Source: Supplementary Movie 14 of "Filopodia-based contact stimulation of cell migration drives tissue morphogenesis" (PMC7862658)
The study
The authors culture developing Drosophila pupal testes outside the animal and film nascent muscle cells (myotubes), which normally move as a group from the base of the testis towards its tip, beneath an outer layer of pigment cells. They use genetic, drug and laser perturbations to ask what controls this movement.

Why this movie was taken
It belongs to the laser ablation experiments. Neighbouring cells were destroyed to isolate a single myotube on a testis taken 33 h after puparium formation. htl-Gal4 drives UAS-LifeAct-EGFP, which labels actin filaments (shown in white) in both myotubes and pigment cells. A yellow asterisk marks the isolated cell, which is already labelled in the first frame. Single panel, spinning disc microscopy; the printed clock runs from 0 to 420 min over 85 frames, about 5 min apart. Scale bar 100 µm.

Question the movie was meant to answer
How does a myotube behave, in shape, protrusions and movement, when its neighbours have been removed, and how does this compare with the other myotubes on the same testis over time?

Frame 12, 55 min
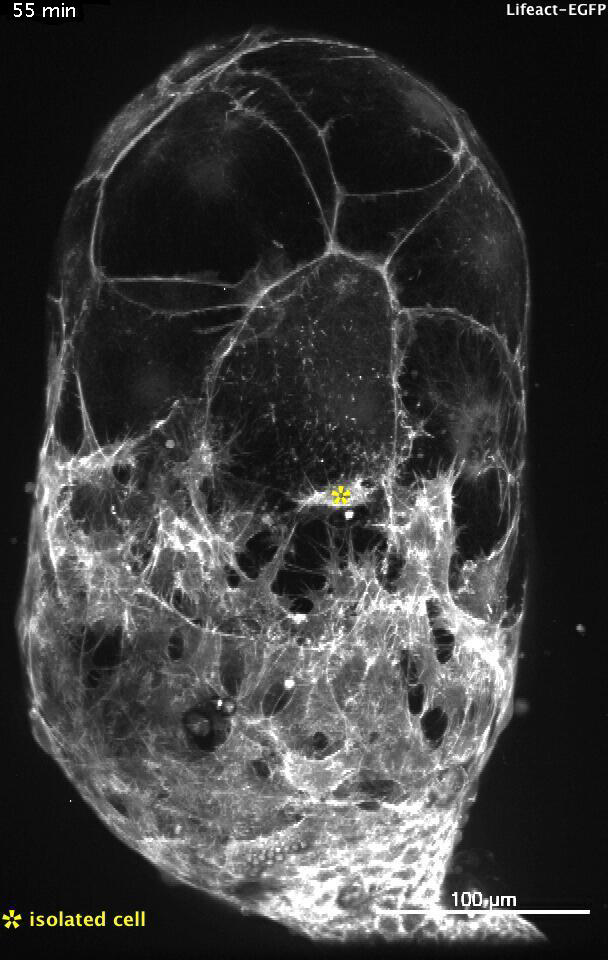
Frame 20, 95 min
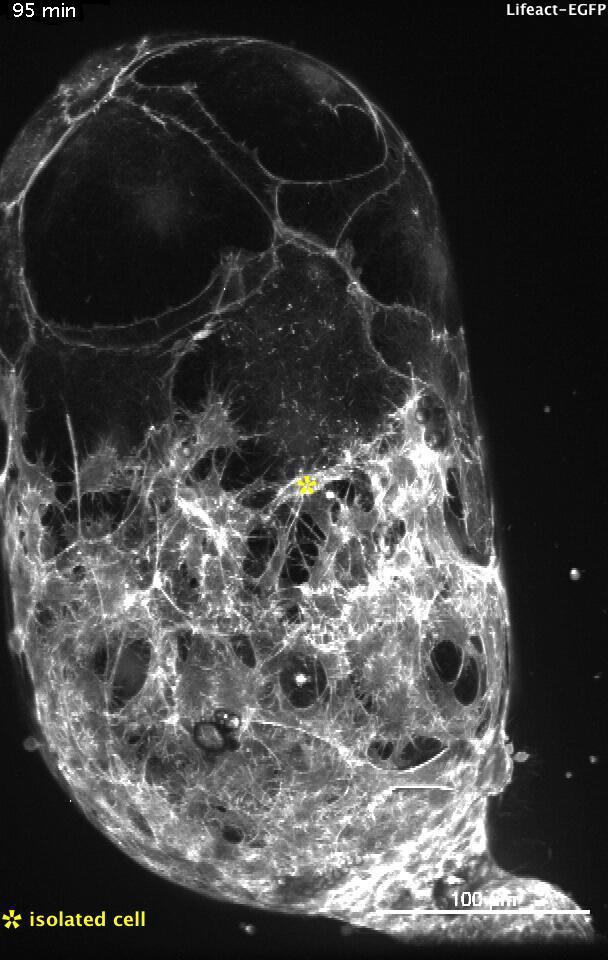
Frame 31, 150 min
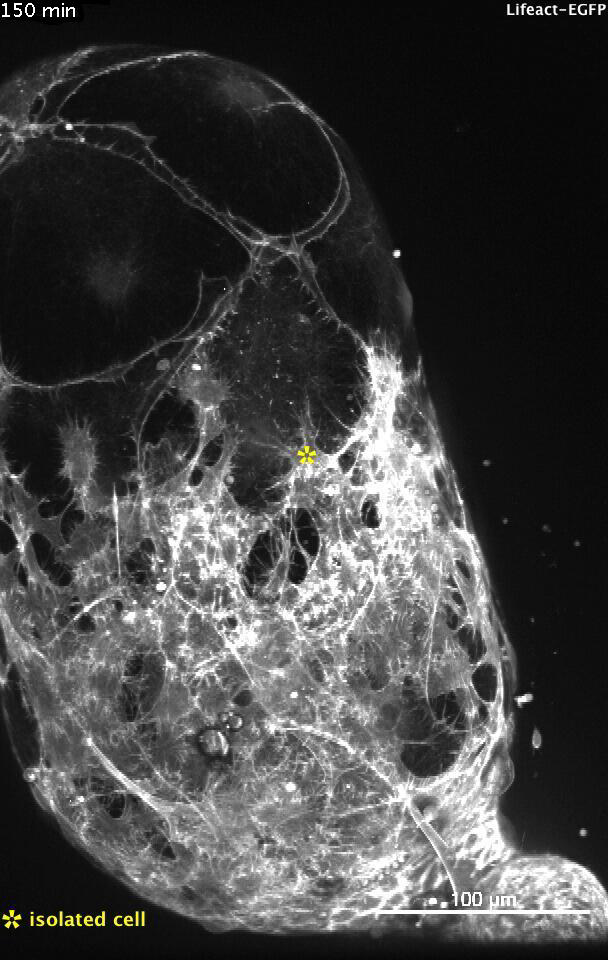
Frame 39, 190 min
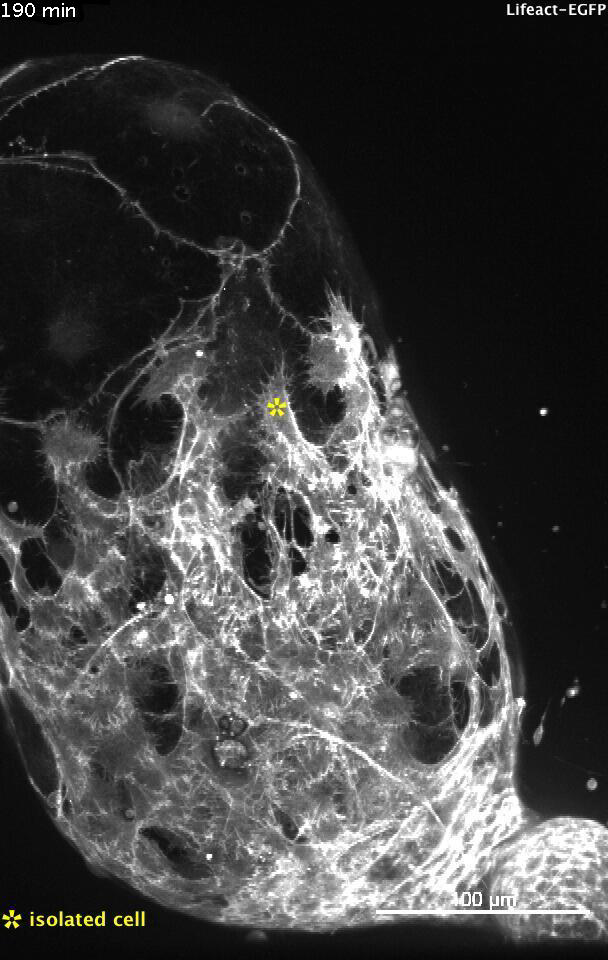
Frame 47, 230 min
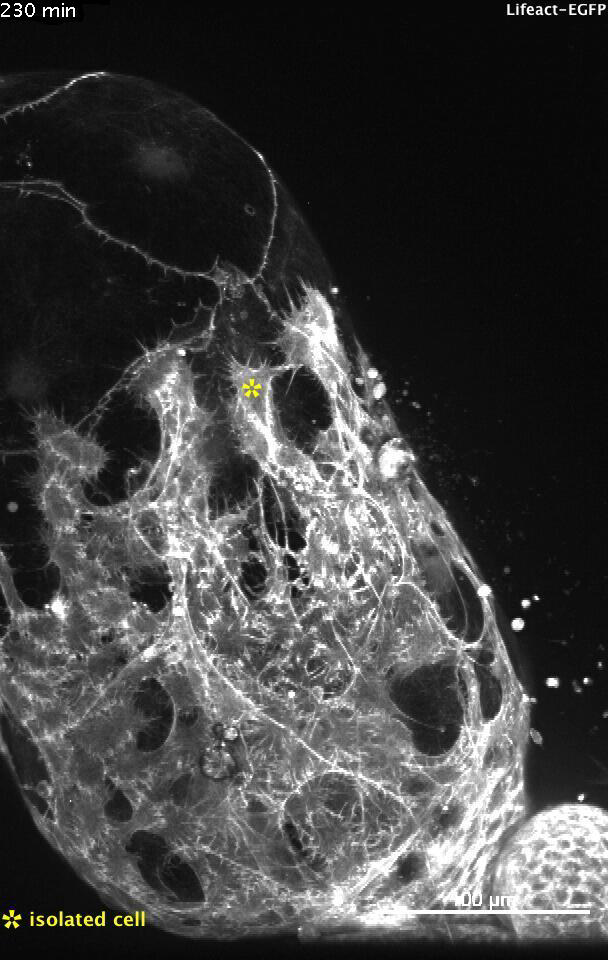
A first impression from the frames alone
A non-isolated leader advances while attached by only a narrow stalk. Seen: from about 70-105 min a rounded, spiky myotube projects ahead of the sheet on a thin neck, with spikes over much of its perimeter, and it moves on toward the tip to about 190 min. The marked cell, touched by thin strands over the same early interval, hardly advances. Inference: broad contact may not be needed to keep moving; one persistent rear attachment, or memory of earlier polarity, might suffice. This is an internal comparison that complicates a simple contact-area rule.

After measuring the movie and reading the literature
A stalked front cell advances, but unsteadily
In one cultured fly testis, one spiky front muscle cell moved about 54 µm towards the tip while joined to the others by a thinned bridge, but it slowed about fourfold when the bridge was narrowest, so the movie does not show that a small contact works as well as a large one.

The tests that would decide the interpretation could not be run: the stalk is never cut and there is no membrane or N-cadherin label. The one test possible here, speed against stalk width, came out against the first reader.

The observation holds for 1 cell in 1 testis. Left of the marked cell a rounded, spiky myotube runs ahead of the sheet. Its bridge is wide or double until about 100 min and a clear stalk from about 105 to 180 min. At a middle threshold the stalk is 6-11 µm in 15 of 16 frames, beside a body of 17-28 µm; a loose threshold gives 7-24 µm, because faint strands join.

The advance is not drift. Landmarks move against it, and correction raises it from 38 to 54 µm over 70-190 min. The mean, 0.43 µm/min, is near the published wild-type mean.

But it is not steady. In successive 25 min blocks the cell moves at 0.54, 0.64, 0.15, 0.58 and 0.34 µm/min. The slow block, 115-140 min, has the thinnest stalk and appears in every reference frame. Speed and width correlate at the middle threshold (Spearman 0.83) but weakly at the loose one (0.42), from five independent blocks and one event. A graded contact effect, a taut stalk and a chance pause all fit. The claim that narrow contact is as good as broad contact is therefore not supported; that the cell made net progress on a narrow visible attachment is.

The contrast with the marked cell is brief. It makes no measurable advance at 70-100 min, then reaches 0.62 µm/min at 140-190 min, and over the whole window its raw displacement nearly equals the leader's. It also lay beside a fresh wound.

Elsewhere, 2 of 4 movies opened show one necked front unit each, the Movie 12 case being weak. I first contrasted these with the isolated pair of Movie 15. On measuring it, the pair crept about 14 µm tipward in 190 min, much like one nearby front cell, so I withdraw that contrast.

The paper does not single out this leader in Fig. 5, and neither its text nor its Fig. 8 model states a contact-area rule. Its N-cadherin knockdown cells, with more free edge, travel as far as normal, so net progress with little contact is expected. In neural crest, transient contacts already restore directed movement in part, and simulated chains run on filopodial contact. What is left as new is one measured example. I judge it a new case of a known kind, of modest interest.

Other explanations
Drift or roll makes the movement: rejected, correction increases the advance; under 5%.
Contact extent does matter, in a graded way: fits the slow spell (1 event, rho 0.83 mid but weak at loose threshold); about 30%.
Slow spell is tension from a taut stalk, or chance pausing: about 55% together; cannot be told apart here.
Polarity memory without contact: not tested, as the stalk never breaks; the paper says isolated cells stop at once; about 10%.
Hidden contact above or below, or guidance along the pigment-cell edge reached from about 150 min, when speed recovers: about 30% as a contributor.
Marked-cell comparison is confounded by the fresh wound and recent first contact: about 70%.

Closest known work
PMC7862658 (source, opened): contact needed for direction, and more free edge does not shorten migration. Different: no single stalked leader measured.
PMC2913244 (opened by passages): neural crest cells with only transient contacts partly recover directed movement, less well than cells with permanent contact; clusters of two or three move as well as large ones. Nearest to the idea of limited contact sufficing; different cells, chemoattractant assay, no stalk.
PMC3367809 (opened by passages): simulated chains persist when leaders keep filopodial contact and break down when it is lost.
PMC5769643 (opened by passages): testis myotubes migrate as an N-cadherin-linked network; no stalk analysis in those passages.
PMC11898445 (abstract only): mir-276a and Heartless in testis myotubes.
Left as new: one measured example of a stalked testis myotube, with a slow spell at the thinnest stalk.

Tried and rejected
Withdrawn from my first version: that the isolated pair in Movie 15 does not advance while sheet cells do. Measured, the pair moves 30 px, about 14 µm, tipward at 65-255 min, and one right front cell 28 px, about 13 µm, at 105-255 min, so that contrast fails in image coordinates; the debris used as a landmark moves too. Withdrawn with it: that connection to the sheet, rather than amount of contact, sets persistence.
Also withdrawn: 'normal speed on the stalk' as a steady rate, because of the 115-140 min slow block.
Automatic template tracking drifted by tens of pixels, so landmarks were placed by eye. One script failed on a missing asterisk in frame 26 and was rerun. Ring coverage rejected as a contact measure: counts the cell's own body, filopodia and asterisk. Slower left stalked cell: dropped, reference-dependent.

